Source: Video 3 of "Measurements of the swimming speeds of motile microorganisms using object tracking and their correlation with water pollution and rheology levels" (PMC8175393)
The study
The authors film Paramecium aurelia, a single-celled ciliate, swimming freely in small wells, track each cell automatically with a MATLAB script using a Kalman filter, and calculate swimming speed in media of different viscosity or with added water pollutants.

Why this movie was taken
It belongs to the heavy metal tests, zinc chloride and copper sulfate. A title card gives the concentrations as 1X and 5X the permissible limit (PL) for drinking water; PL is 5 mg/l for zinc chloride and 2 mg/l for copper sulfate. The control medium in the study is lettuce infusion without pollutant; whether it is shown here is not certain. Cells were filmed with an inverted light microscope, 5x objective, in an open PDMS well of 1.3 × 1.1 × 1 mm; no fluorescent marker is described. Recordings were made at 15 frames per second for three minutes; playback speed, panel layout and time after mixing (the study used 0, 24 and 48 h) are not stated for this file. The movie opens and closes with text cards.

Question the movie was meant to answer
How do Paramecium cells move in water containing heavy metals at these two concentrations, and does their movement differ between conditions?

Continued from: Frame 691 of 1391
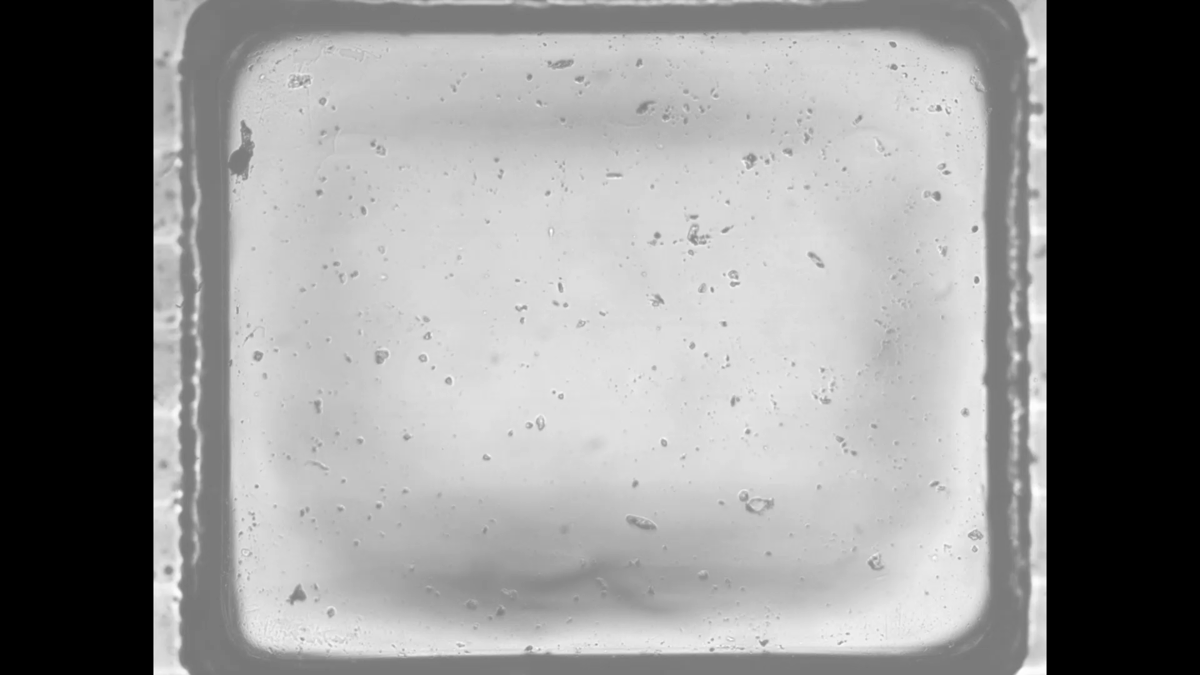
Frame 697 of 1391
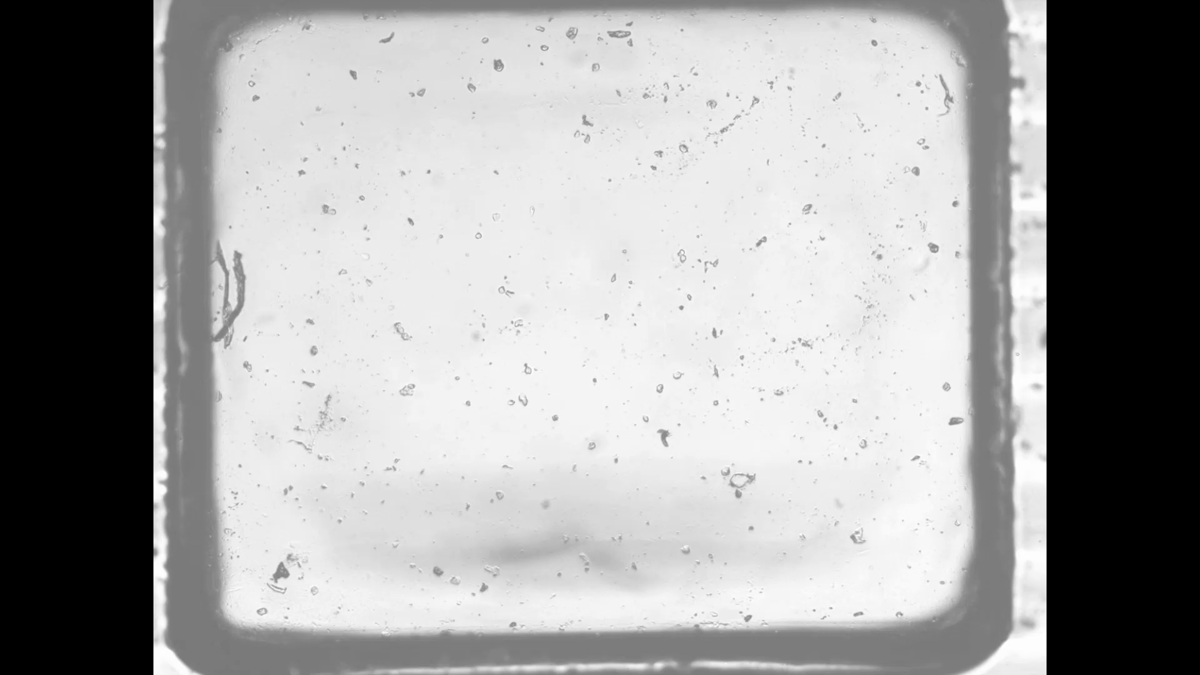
No cell response can be read across this interval, because the zinc 5X recording ends with its ciliate still without net travel and a different preparation replaces it. The new condition is unlabelled; copper sulfate is the likely next test, but that is a guess.

The whirling ciliate and its three motionless neighbours are gone, while many fixed specks return in the same arrangement. Those neighbours were therefore not part of the well, which leaves immobile cells or loose debris.

Here the best candidate cells are a compact elongated body beside the right wall, a bent one in the lower half and a slender one at the top wall, all roughly 25 to 40 µm long. A single frame cannot show whether cilia drive any of them. If this is copper, renewed straight travel would suggest steering is intact, whereas turning in place would suggest that whirling is not specific to zinc.

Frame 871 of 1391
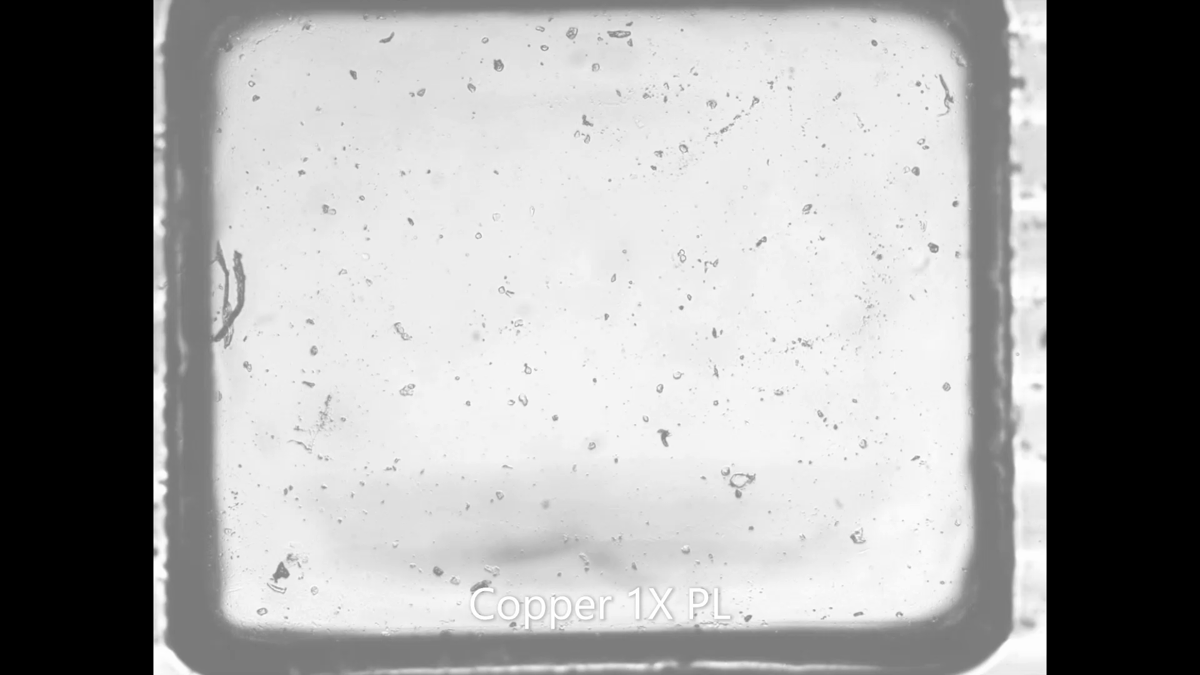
In copper 1X, now confirmed by the label, a ciliate holds a steady forward drive from the right wall to near the bottom wall, covering about 0.88 mm, or roughly 20 of its body lengths. Its overall course is nearly straight but is built from a shallow helix: the axis swings through about 20° and the path weaves about 5 µm to each side, once every 33 or so movie frames, carrying the cell about 170 µm, nearly four body lengths, per turn. It passes close to a ring-shaped inclusion without slowing or visibly backing. Such regularity implies balanced ciliary beating, a steady ATP supply and no sustained calcium-triggered reversal, though brief reversals could be missed.

Steering therefore looks intact, unlike the whirling in zinc 5X and more like the zinc 1X swimmer, whose helix had a similar period and gain per turn. It covers about 5 µm per movie frame, slightly more than that cell did in open water, so no copper-specific slowing is evident. Without a control, both could still be slowed.

The bent and slender bodies I listed as candidate cells do not move, so they are probably debris.

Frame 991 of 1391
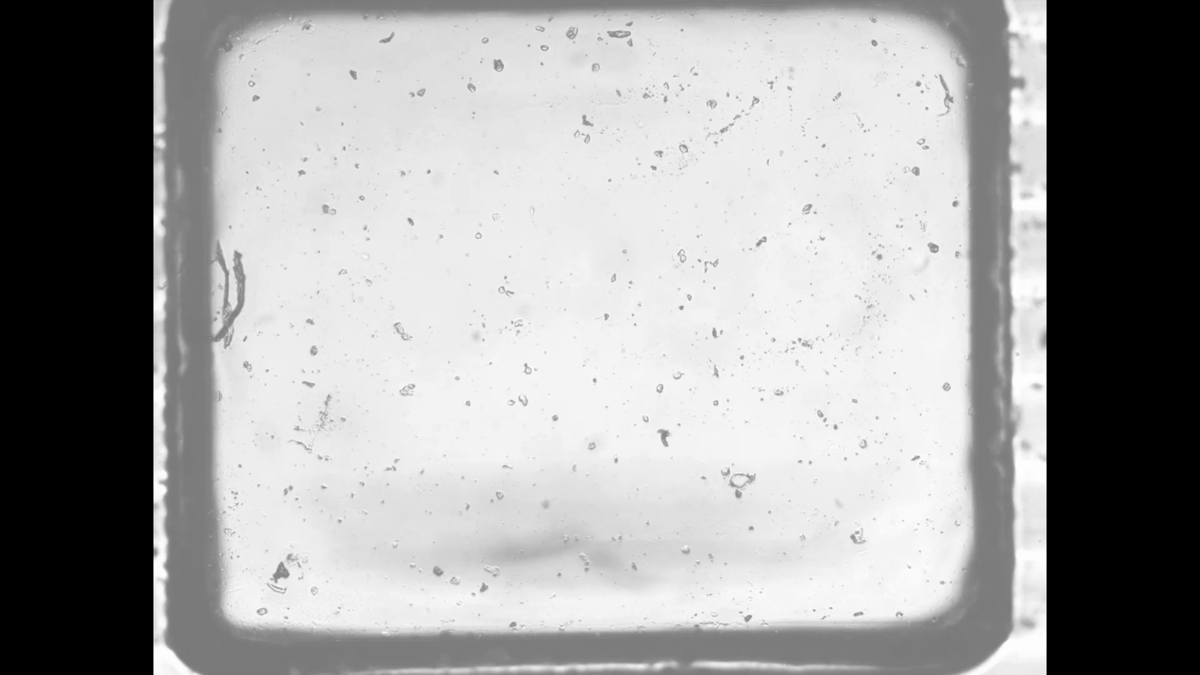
The ciliate in copper 1X keeps its forward drive and now changes course smoothly near the bottom wall. It bends from its diagonal approach into a path roughly parallel to that wall and about 60 µm from it, with its long axis following. No backing is visible, so this gentle redirection looks unlike a full calcium-triggered avoiding reaction. From other work, hydrodynamic and contact interactions can align ciliates with surfaces, though spontaneous steering would look similar.

Its progress dips slightly after the turn, then recovers. It covers nearly 0.4 mm before the far side wall at about 4.7 µm per movie frame, matching its earlier open-water pace. Ciliary output therefore shows no sign of fading over this short stretch, although slower copper damage remains untested.

At the far wall the cell disappears. It may be hidden in the wall's dark edge or have swum out of focus, so its disappearance does not indicate stopping or death.

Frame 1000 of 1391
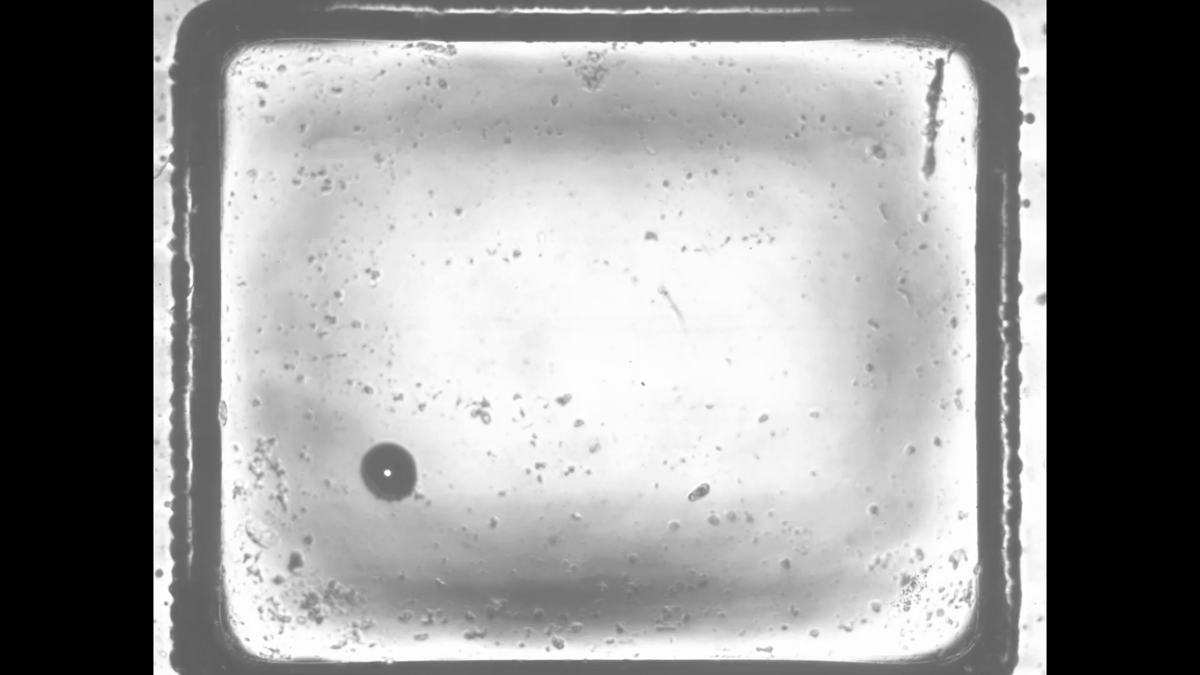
No swimming response can be read across this interval, because the copper 1X recording gives way to a different well, leaving the fate of the ciliate that vanished at the wall unknown. The new condition is unlabelled; copper 5X would complete the series, but that is a guess.

The best candidate cell lies in the lower half of the well: a smooth-edged oval about 45 to 50 µm long with granular contents, close in size to the earlier swimmers. The inner granules could be food vacuoles, which would fit a feeding ciliate, and its intact outline gives no sign of swelling or lysis. An intact cell can still be immobile, though, so only movement will show whether its cilia work.

Granular clumps in the lower corners may be bacteria and organic debris, able to feed cells and bind copper. The dark sphere with a bright centre is most likely an air bubble, an obstacle rather than a rounded, dying cell.

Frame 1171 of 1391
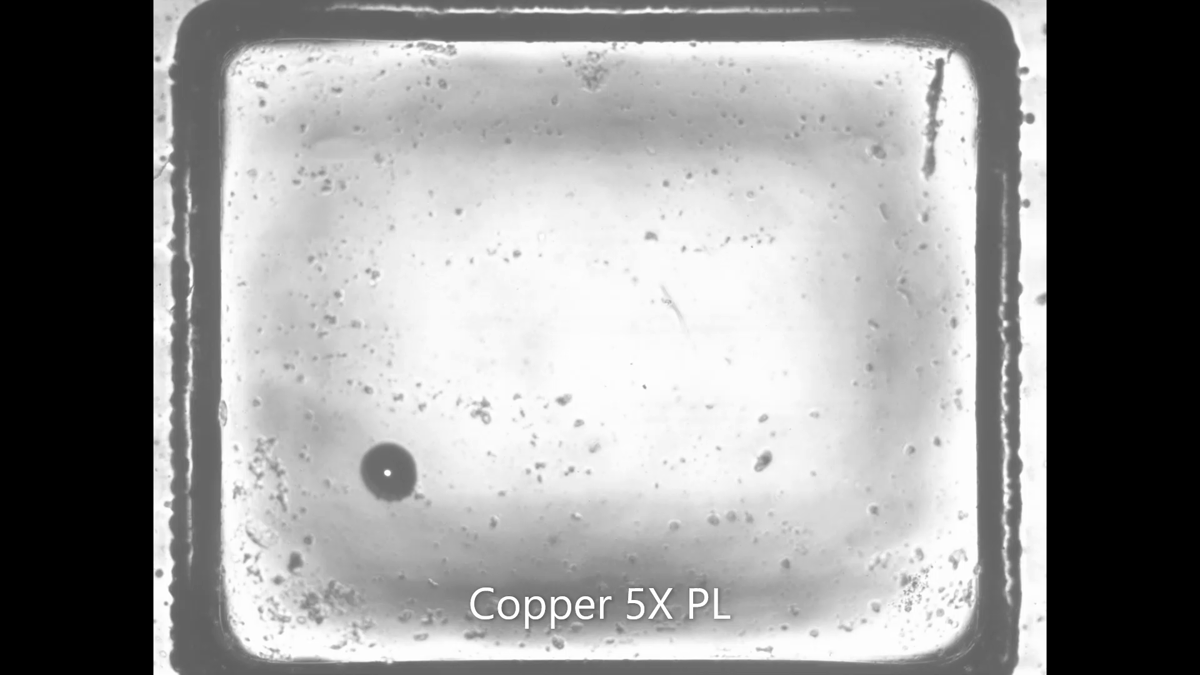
In copper 5X, now confirmed by the label, the granular oval proves to be a swimming cell that spins its axis briskly but gains little ground. It creeps about 125 µm toward the right wall, a little over two body lengths, at about 0.7 µm per movie frame, roughly one-seventh the pace of the copper 1X swimmer if both clips play at the same rate. Its long axis swings through 50–57° about every 28 frames, and it looks shortened once per swing, so the body probably traces a wide cone, as in helical swimming. This cycle is at least as fast as the 33-frame turn in copper 1X, so the cell gains only about 20 µm per turn against about 170 µm there, a contrast that does not depend on playback speed.

No backing is visible, and a passive drifting body would not gyrate so regularly. A plain shortage of ATP or dynein force would be expected to slow turning as well as travel, so a changed beat direction fits better. In a model fitted to Paramecium recordings, intermediate ciliary calcium reduces forward speed while widening the angle and speeding the spin (PMC9946239). Copper could raise calcium this way, but feeding near the floor is possible, the cell is much plumper than the copper 1X swimmer, and one cell cannot establish a dose effect.

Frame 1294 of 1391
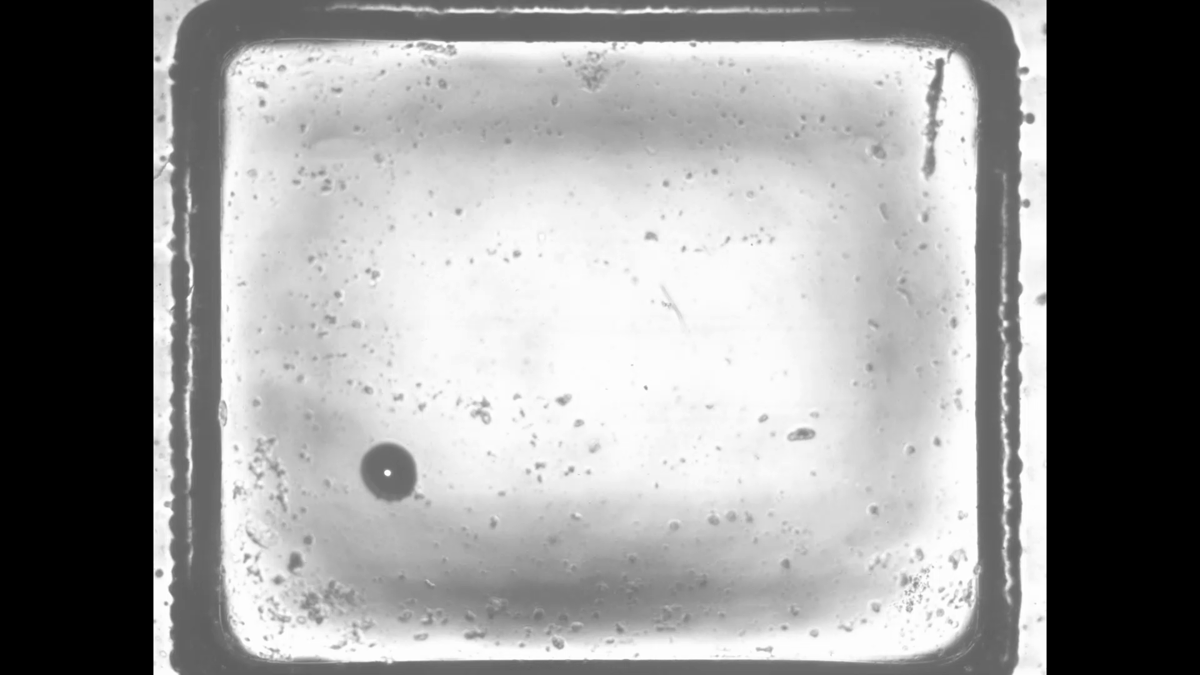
The ciliate in copper 5X is still alive and keeps the same wide-coned, slow-travelling gait. It advances only about 80 µm, about one and a half body lengths, matching its earlier crawl, while its axis still swings through 50–57° about every 28 movie frames. Neither the swing nor its rhythm has grown or faded; only the mean heading has shifted by about 10°. The cell again looks shorter once in each cycle, which supports tilting in depth over flat gliding on the floor.

A cone this wide would by itself cost only around a tenth of the forward progress, so tilt alone cannot explain the slow pace: the push along the body axis must also be small. A stable rhythm with little thrust suggests cilia that beat in a more sideways direction, or partly against one another, in a lasting state rather than repeated avoiding reactions or a progressive loss of energy. A copper effect on membrane voltage or calcium could do this, and so could a normal slow feeding mode or a different kind of cell; one swimmer without a control cannot separate these.

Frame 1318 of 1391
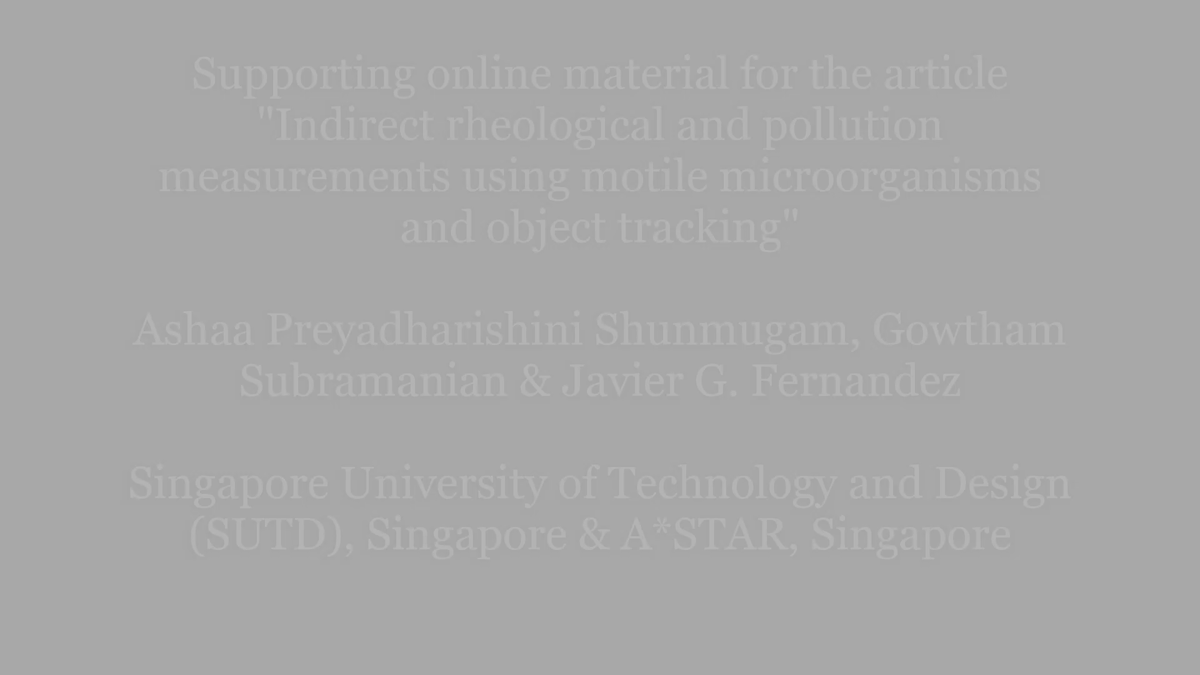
The ciliate in copper 5X is last seen still in the well, intact and slowly progressing; the recording then gives way to the closing card, so its later recovery or decline cannot be followed.

Across the four clips, each tracked swimmer kept moving. At 1X in either metal, cells crossed many body lengths on directed, shallow helices, whereas at 5X the zinc cell circled and pivoted within a body length and the copper cell crawled while its axis traced a wide cone. Both 5X cells moved their bodies but gained little distance, which fits a changed direction or balance of ciliary beating better than paralysis. The copper cell turned about as often per movie frame as the 1X swimmers, so failing ATP supply is not the simplest reading. Disturbed membrane control of the beat could account for both 5X patterns, but that is a guess.

No untreated cells appeared in the recordings shown, and with one tracked swimmer per condition, unstated exposure time and bodies only about half the expected Paramecium length, the dose pattern remains suggestive.

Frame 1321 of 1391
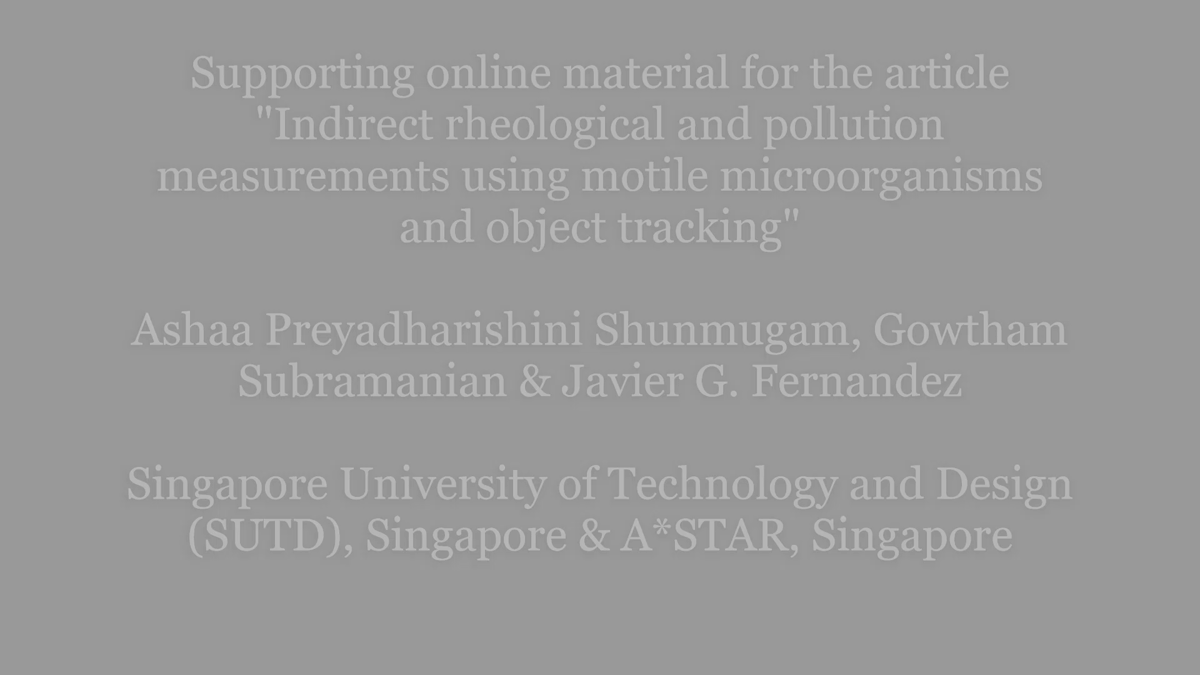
No ciliate is in view: the closing card has only become clearer, so this interval adds nothing about how the cells respond to zinc or copper.

The card describes the work as using motile microorganisms to measure pollution indirectly, which makes the cell itself the sensor. Its swimming speed combines ciliary beat strength, coordination and steering with the drag of the medium, so a slow cell does not reveal which of these changed. The two 5X swimmers illustrate this. If tracking follows each cell's centre, both would score as slow, although the zinc cell was turning actively in place and the copper cell was creeping along a course with a wide swing. Recording body rotation as well as speed would help separate lost steering from weak propulsion, while beat frequency and membrane potential would be needed to test the mechanisms I guessed at.

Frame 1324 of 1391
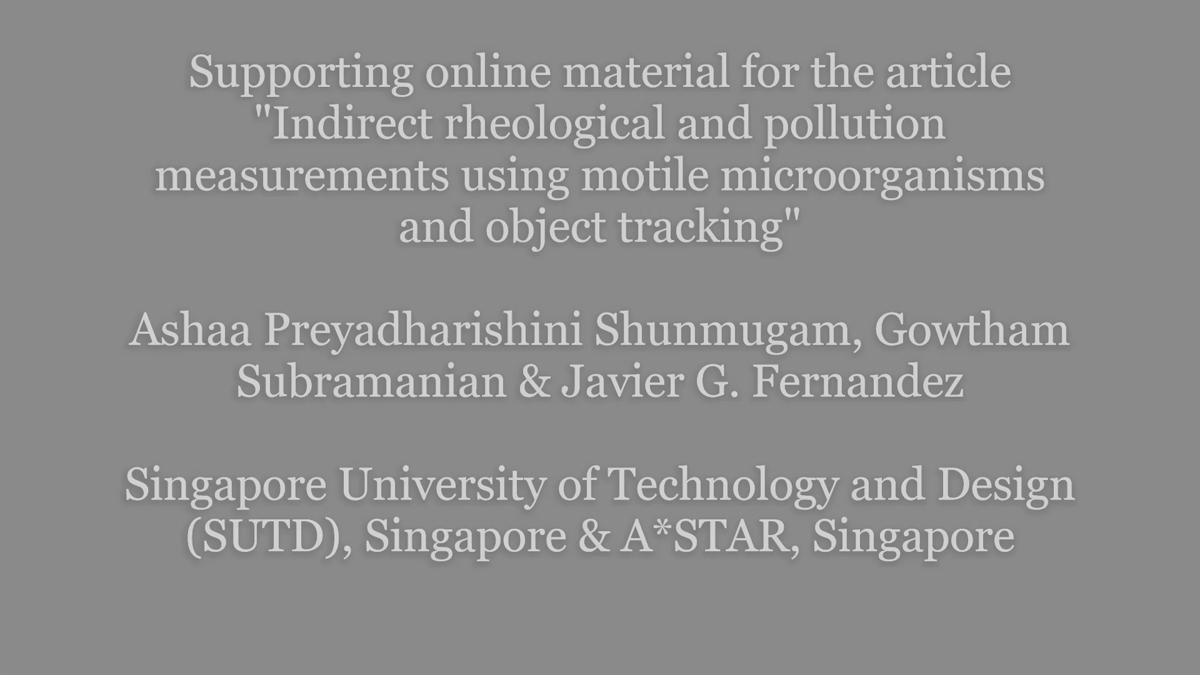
No ciliate is visible: the closing card has only become clearer, so this interval adds no evidence about swimming in zinc or copper, and the earlier contrast between the 1X and 5X swimmers stands as it was.

One limit remains for using a cell as the sensor: its baseline must be known. From other work, a ciliate's normal speed depends on species, temperature and feeding state, because these affect ciliary number, beat frequency and energy supply. The swimmers here were only about half the expected Paramecium length, and their surroundings differed in food and debris. Part of the difference between clips could therefore come from different cells or conditions and not from metal. Following the same cells before and after adding zinc or copper would be a stronger test, and returning them to clean medium would show whether any loss of ciliary drive is reversible.

